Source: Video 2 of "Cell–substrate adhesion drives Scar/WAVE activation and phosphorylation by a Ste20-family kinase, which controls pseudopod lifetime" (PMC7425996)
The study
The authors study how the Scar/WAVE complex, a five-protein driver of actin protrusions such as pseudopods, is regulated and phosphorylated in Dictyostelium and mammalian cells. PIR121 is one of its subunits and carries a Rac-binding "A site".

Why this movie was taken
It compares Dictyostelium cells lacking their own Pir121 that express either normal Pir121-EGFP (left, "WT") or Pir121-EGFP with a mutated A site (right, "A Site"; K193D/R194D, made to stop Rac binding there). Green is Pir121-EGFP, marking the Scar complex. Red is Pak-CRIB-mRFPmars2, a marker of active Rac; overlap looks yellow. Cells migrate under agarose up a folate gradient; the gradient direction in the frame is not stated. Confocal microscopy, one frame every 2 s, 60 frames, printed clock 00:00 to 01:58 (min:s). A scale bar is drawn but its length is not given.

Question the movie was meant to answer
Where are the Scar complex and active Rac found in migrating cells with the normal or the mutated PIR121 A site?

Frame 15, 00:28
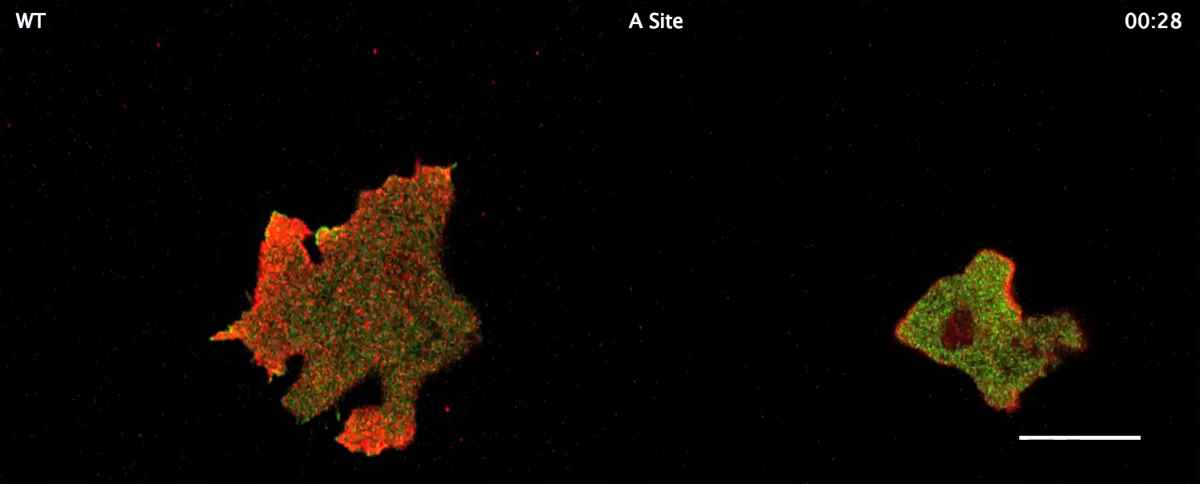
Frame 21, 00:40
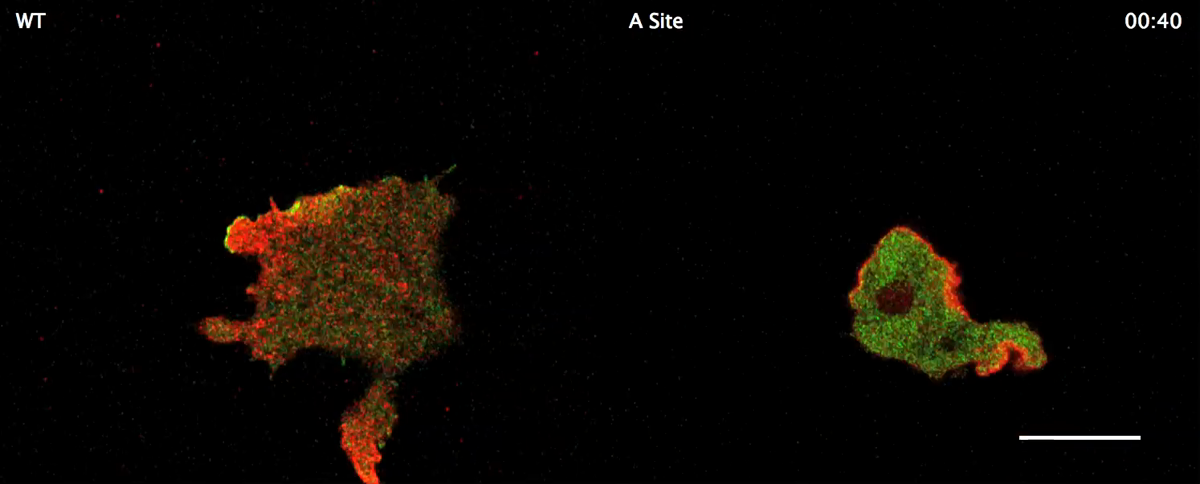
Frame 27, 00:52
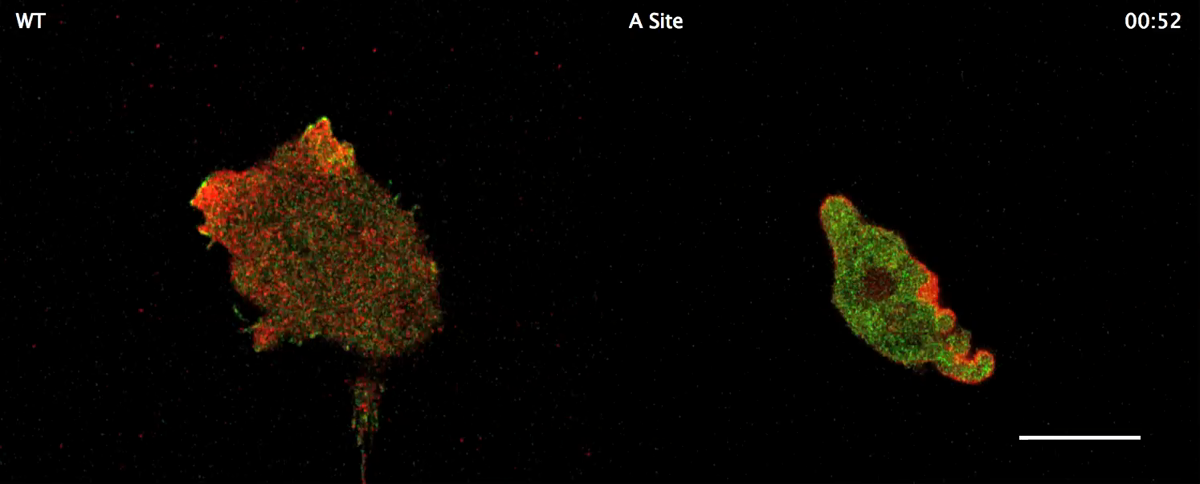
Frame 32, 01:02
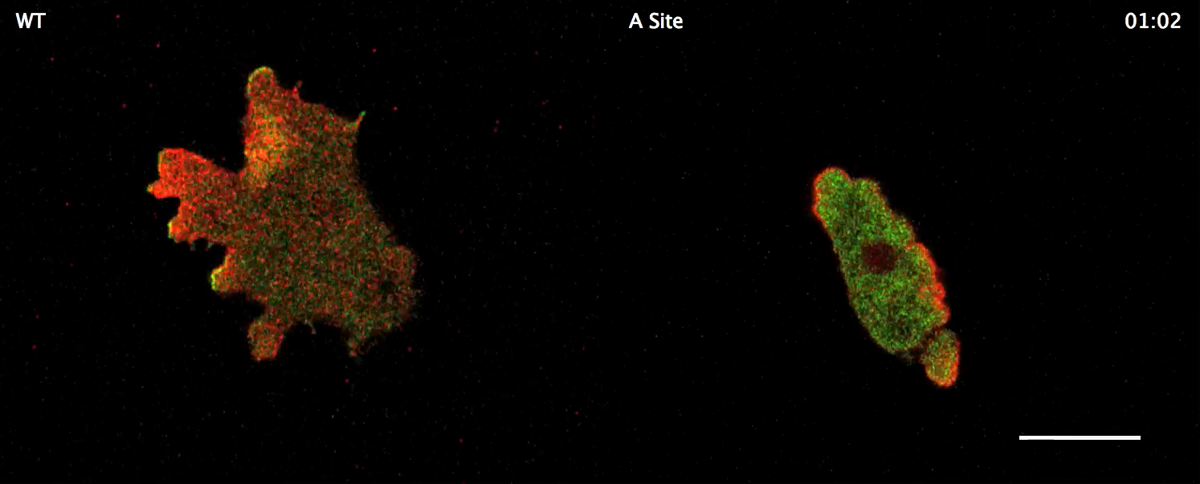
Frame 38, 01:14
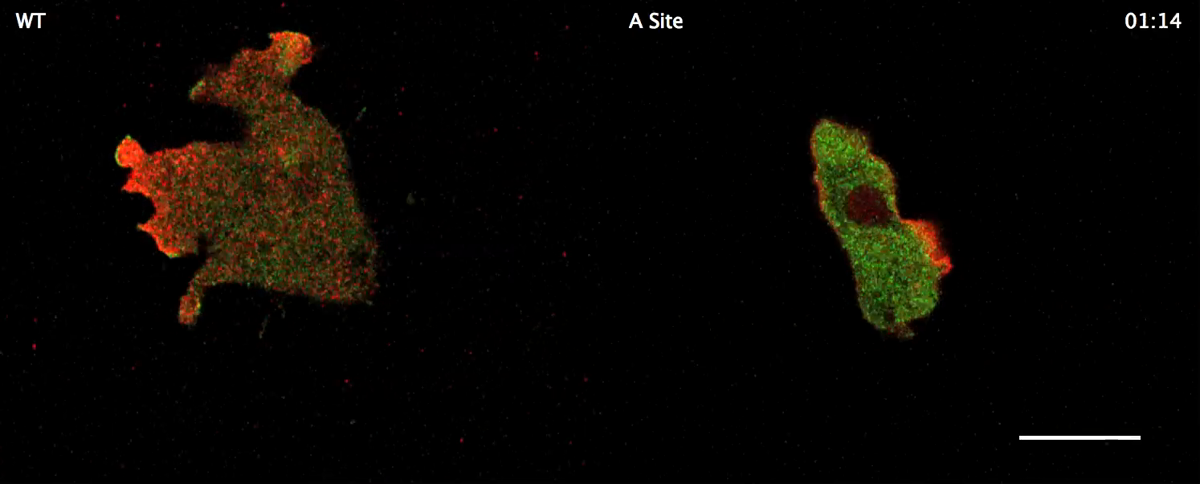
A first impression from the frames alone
New pseudopods start as Pir121-rich, CRIB-poor bumps and fill with active Rac later. Seen: the upper bump is capped by Pir121 at 00:50, when CRIB is only weakly raised, and CRIB fills it by 00:52-00:56. The flank bump at 00:56 is Pir121-rich with little CRIB. Established model: active Rac binds PIR121 and activates the complex. Inference: a very small or short-lived Rac pool may suffice, another input may place Scar, or Scar may feed back onto Rac. The probe itself may also mislead: Pak-CRIB and the Scar complex both bind GTP-Rac, so a Scar-rich site could hide Rac from the probe.

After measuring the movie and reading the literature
In one cell, Rac marker trails Scar slightly
In one crawling amoeba, the Rac marker tends to follow the protrusion-building Scar complex by about two seconds at the cell edge, but in many measures the two rise together, so the film does not show Scar arriving before Rac.

What would settle this could not be done: no second WT cell, no independent Rac sensor, no reverse alignment on Rac onset (too few events), and frames 2 s apart. Everything below is one cell.

The bumps are real, and one of the two behaves as the first reader said. On the upper margin a Pir121 cap appears at 00:48 (1.02 to 1.76 times the cell body) while CRIB inside is unchanged (1.44 to 1.48), then climbs to 2.87 within three frames. On the flank both rise in the same frame at 00:56 (Pir121 1.14 to 2.02, CRIB 1.09 to 1.53) and CRIB goes on rising for six seconds. At birth CRIB is about what the quiet margin shows, so 'little CRIB' is fair for these two, while absence of Rac is not shown.

Across the edge the result is mixed. In the narrow tip band Pir121 predicts CRIB two seconds later better than the reverse (0.515 against 0.358; same with backward mapping), and tip changes couple only at +2 s. Six band-Pir121 onsets give a mean CRIB peak one frame after Pir121. Against this, four tip-Pir121 onsets have CRIB peaking in the same frame, the wider and deeper bands couple most strongly at zero lag, and at six protrusion onsets Pir121 was not raised. So 'new pseudopods start Pir121-rich and CRIB-poor' does not hold as a rule even in this cell.

Skew between the channels is not the cause, since edge offset hardly depends on retraction speed. Red clipping in frames 8-19 and focus change at the ends of the window remain weaknesses.

The cautious biology, which is inference: Scar patches are quick and narrow, the Rac marker broader and, at the tip, slower to fade, so its peak trails. The mutant cell beside it has CRIB at its edge without Scar there: Rac binding is needed to place Scar, and Scar is not needed for CRIB. Masking of Rac by Scar, and feedback from Scar to Rac, are untested; Fig 2J is compatible with masking but is one line per strain.

The paper states the principle, that Rac can follow protrusion and Scar varies more locally, and shows location only in Fig 2I-J. The nearest independent paper I opened finds Rac1 raised before protrusion in tumour cells. What is left as new is a tip-band offset of about two seconds in one cell, worth a faster film rather than a claim.

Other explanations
1. Probe competition: Scar bound to Rac-GTP hides it from Pak-CRIB at the tip. SEEN for: tip CRIB moves little while tip Pir121 jumps (1.23 -> 1.30 v 1.01 -> 1.76); Fig 2J has a higher CRIB peak for the A-site line scan (about 2000 v 450 A.U.). Against: band CRIB rises with Pir121, tip CRIB does not jump when Pir121 falls; Fig 2J is one line per strain, and the two cells differ in brightness and focus. Untested: probe dose, independent sensor. About 0.15.
2. Scar or its actin feeds back to raise Rac. For: tip-band order. Against: 4 tip onsets without lag, lag-0 coupling in the wider band, and CRIB at the A-site cell's edge without Scar there, so Scar is not needed for CRIB, though amplification could be. Untested: any perturbation. About 0.12.
3. Probe arrival or geometry: CRIB spreads over a wider membrane, Scar is confined to the tip, and a bump touching the imaged plane may show Scar first. For: thin cap and broad fill; lag confined to the tip band. Not separable from the best explanation with one plane. About 0.12.
4. Channel order, bleaching, focus, saturation. Against: edge-offset test. Remaining weakness: red clipping in frames 8-19 and focus change at the window ends. About 0.04.

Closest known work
Nearest opened: PMC7425996 (source) states the principle from earlier work, that Rac can follow protrusion and Scar varies more locally than Rac, without measuring a Pir121-CRIB lag in the passages read.
Nearest independent paper opened: PMC8942371, Rac1 FRET in HT1080 cells: Rac1-GTP is high about 20-30 s before protrusion and lowest at peak speed. Same question, different cells and sensor, opposite order; WAVE not analysed.
Also opened: PMC6926487 (targeted passages), active Rac and WASP in Dictyostelium; no Scar-CRIB timing in the passages read.
Abstract only: PMC10724141 (Rac tightly coupled to protrusion), PMC8700165 (Scar complexes that cannot bind Rac are not phosphorylated).
Not available: Machacek 2009, PMC2885353; from memory Rac1 follows edge advance. Veltman et al. on Scar/WASP and upstream regulators, probably source ref. 8, not found, may already hold two-colour data.
LEFT AS NEW: a roughly 2 s tip-band offset between Pir121 and Pak-CRIB, in one cell.

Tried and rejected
Channel-order delay: rejected by edge offset v speed. Mapping-direction bias: same asymmetry backward. Bleaching: each frame is normalised to its own cell body. Saturation and focus: mostly small, but not excluded in frames 8-19 and at the window ends (my first version wrongly said both lay outside the window). Repeat in S1: no Scar channel. Alignment on CRIB onset: too few events, and that script stopped there, so deep-CRIB onsets were never tabulated. Alignment on protrusion onset: 6 WT frames, no early Pir121 rise, which counts against the reader's general title. First version also omitted the 4 lag-free tip-Pir121 onsets; now reported.

